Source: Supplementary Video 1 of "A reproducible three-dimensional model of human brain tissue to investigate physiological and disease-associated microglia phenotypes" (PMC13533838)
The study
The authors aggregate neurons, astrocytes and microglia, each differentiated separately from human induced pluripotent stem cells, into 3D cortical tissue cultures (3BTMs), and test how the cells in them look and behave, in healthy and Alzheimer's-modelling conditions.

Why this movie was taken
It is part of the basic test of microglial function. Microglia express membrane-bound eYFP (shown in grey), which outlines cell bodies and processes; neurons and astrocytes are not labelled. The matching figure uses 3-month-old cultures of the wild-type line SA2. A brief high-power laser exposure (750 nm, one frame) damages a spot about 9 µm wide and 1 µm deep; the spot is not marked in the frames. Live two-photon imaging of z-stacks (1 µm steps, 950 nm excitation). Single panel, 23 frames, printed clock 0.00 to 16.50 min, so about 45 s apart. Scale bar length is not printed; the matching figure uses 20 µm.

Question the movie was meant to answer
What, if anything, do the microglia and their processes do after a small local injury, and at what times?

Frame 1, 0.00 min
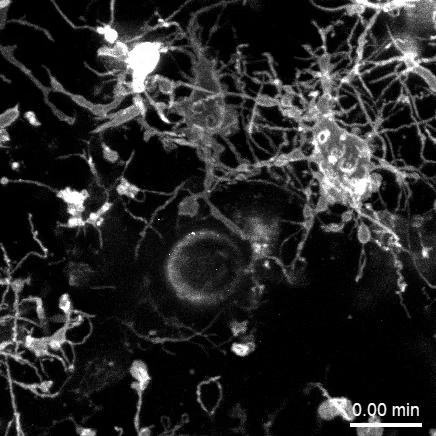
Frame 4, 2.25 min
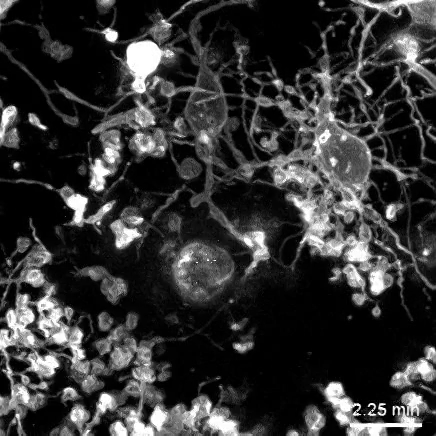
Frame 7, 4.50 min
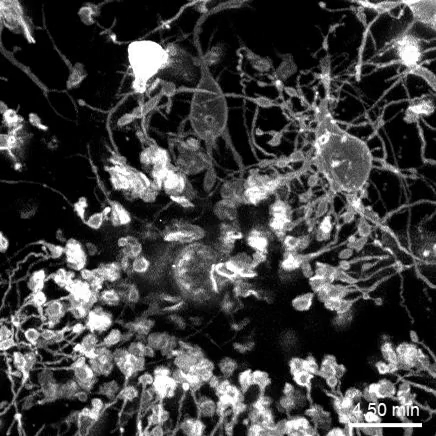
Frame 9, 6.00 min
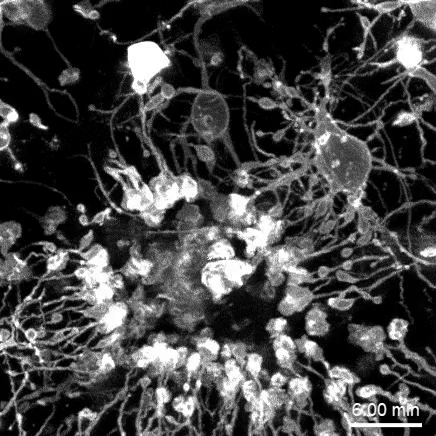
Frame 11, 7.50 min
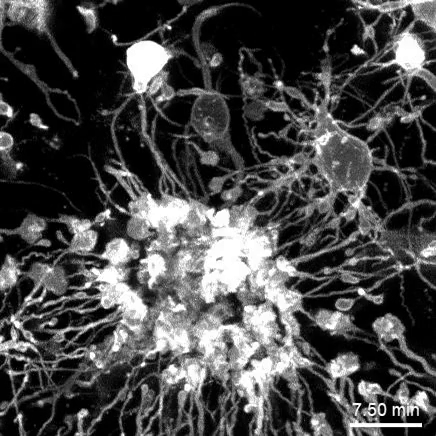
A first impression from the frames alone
Some microglial membrane closest to the injury stays inert and fades while more distant tips race in. Seen: a thin filament under the ring and a pair of small bright endings beside it barely move, form no travelling bulb and dim until the front overruns them, while tips starting much farther away become ruffled and advance. If a wound attractant is the only control, near tips should respond first. Inference: these pieces may be damaged or severed, desensitised by very high nucleotide, or below a needed cell-scale response. Leaving the imaged depth could also explain the fading.

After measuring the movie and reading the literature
Still scraps beside the wound are probably debris
In one movie, three pieces of microglial membrane near a laser wound stay put and fade while other processes rush in; they are more likely leftovers or normally quiet fine processes than living tips that refuse to respond, but whether they are still attached to a cell cannot be seen.

What could not be tested comes first: whether these pieces are attached to a cell, how deep they lie, and whether any cell died. The cause is inferred from one injury movie.

After a small laser injury, human microglia in this tissue send bulb-tipped processes inward and cover the spot. The first reader noticed that a thin filament and two bright endings near the ring take no part. That is correct. After a small shift as the ring shrinks, the endings stay within about 0.3 µm through frame 7 and lose more than half of their displayed brightness. The filament also stays put by eye. They lie about 12-25 µm from the ring centre, while most early ruffled patches are at 40 µm or more, though these counts do not allow for how few tips remain near the wound.

The claim that near membrane is inert does not hold as a rule. Of four near structures followed, three are still and one, an arm at 14.5 µm, is reshaped by frame 2 and later wraps the ring. A thin loop 34 µm away is as still as the filament and dims too, and a responding cell's soma dims in the first frames. Fading alone therefore says little.

Supplementary Video 4 is the useful control: it is the same field without injury. A microglia about 26 µm from the later ring is absent from the start of the injury movie, with beading stubs in its territory. About half of the membrane 11-30 µm from the ring is missing in the first injury frame, against 13-31% farther out and 3-15% baseline turnover. The endings area is far brighter than in any baseline frame.

Against this, a second cell 53 µm away is also missing at first and its place fills later, so imaged depth probably differed, and the left cell is not proven dead. A fainter baseline patch resembles the endings. The filament pre-existed, was dimming, and changed no faster before injury than after.

I favour debris for the two endings (about 55%); for the filament, a normally quiet fine process is about as likely. Desensitisation is disfavoured by one reacting arm only.

The paper's readable text does not discuss this, and its figures could not be opened. It is expected: ablated microglia collapse around an autofluorescent sphere while neighbours respond (PMC6513965), and vanishing debris is allowed for in a published analysis (PMC7769883). Interest is low. Raw stacks spanning the pulse would settle it.

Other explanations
1. Fine processes that are normally static, undamaged, with the response carried by thicker bulb-bearing processes (about 25% overall; about as likely as debris for the filament). For: the loop is nearly still in baseline frames 1-9 (consecutive correlation 0.93-0.96) and the left filament dims 118 to 66 without injury. Against: loop correlation drops to 0.58-0.89 in the last 4 baseline steps, when moving bulbs enter its box; it does not explain the bright lumps.
2. Depth: pieces leaving the stack, and projected distance not being true distance (about 15% as sole cause; probable contributor). For: the right-edge cell. Against: endings keep shape and place while fading. Untested without raw stacks.
3. Desensitisation by very high nucleotide (about 3%). Against: the 14.5 µm arm responds by frame 2, nearer than both endings, n = 1. Not tested directly.
4. Need for a connected cell body, as a mechanism apart from debris (about 2%). Untested; attachment unresolved.
5. Bleaching or display scaling alone (unlikely). Mean intensity rises, though incoming membrane also raises it; the loop arm loses about 12% in the 10 min baseline. But part of the early dimming is not local (right soma 150 to 98), so fading by itself does not mark the near pieces as debris.

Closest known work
Nearest: PMC6513965 (opened). In vivo laser ablation of a single microglia: its processes collapse, a bright autofluorescent sphere about 20 µm wide marks the site, other cells extend processes into a ring. Same: sphere and collapsed remains beside responding neighbours. Differs: mouse, soma hit on purpose, remnants not followed.
PMC7769883 (opened): negative convergence after laser injury is said to indicate fluorescent debris that disappeared and was not replaced; early outward movement is tissue deformation; first wave from within about 45 µm. Same: fading debris near the core is expected. Differs: mouse, no piece-by-piece account.
PMC4424843 (opened): nearest ring of cells always responds, second ring does not; the reverse of a general near-inert rule.
PMC10929239 (opened): passages read do not address it.
Left as new: only the piece-by-piece description in a human iPSC-derived 3D culture, from one movie.

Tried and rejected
Whole-box phase correlation jumped to impossible shifts, even for the right soma in one frame, and was replaced by bounded template matching. A first ring fit stopped at its search border; a corrected fit was used, so radii in a check use a rough centre. A ridge measure fell at every distance (near filament median to 0.13, beyond 40 µm to 0.56 by frame 4); it falls when processes simply move, so it was not used as evidence. Filament intensity after frame 4 is contaminated by incoming bulbs. One registration script stopped before its last box; the intensities it missed were measured in a check. Onset against distance for every tip could not be tested: projection only, few near tips, 45 s sampling.

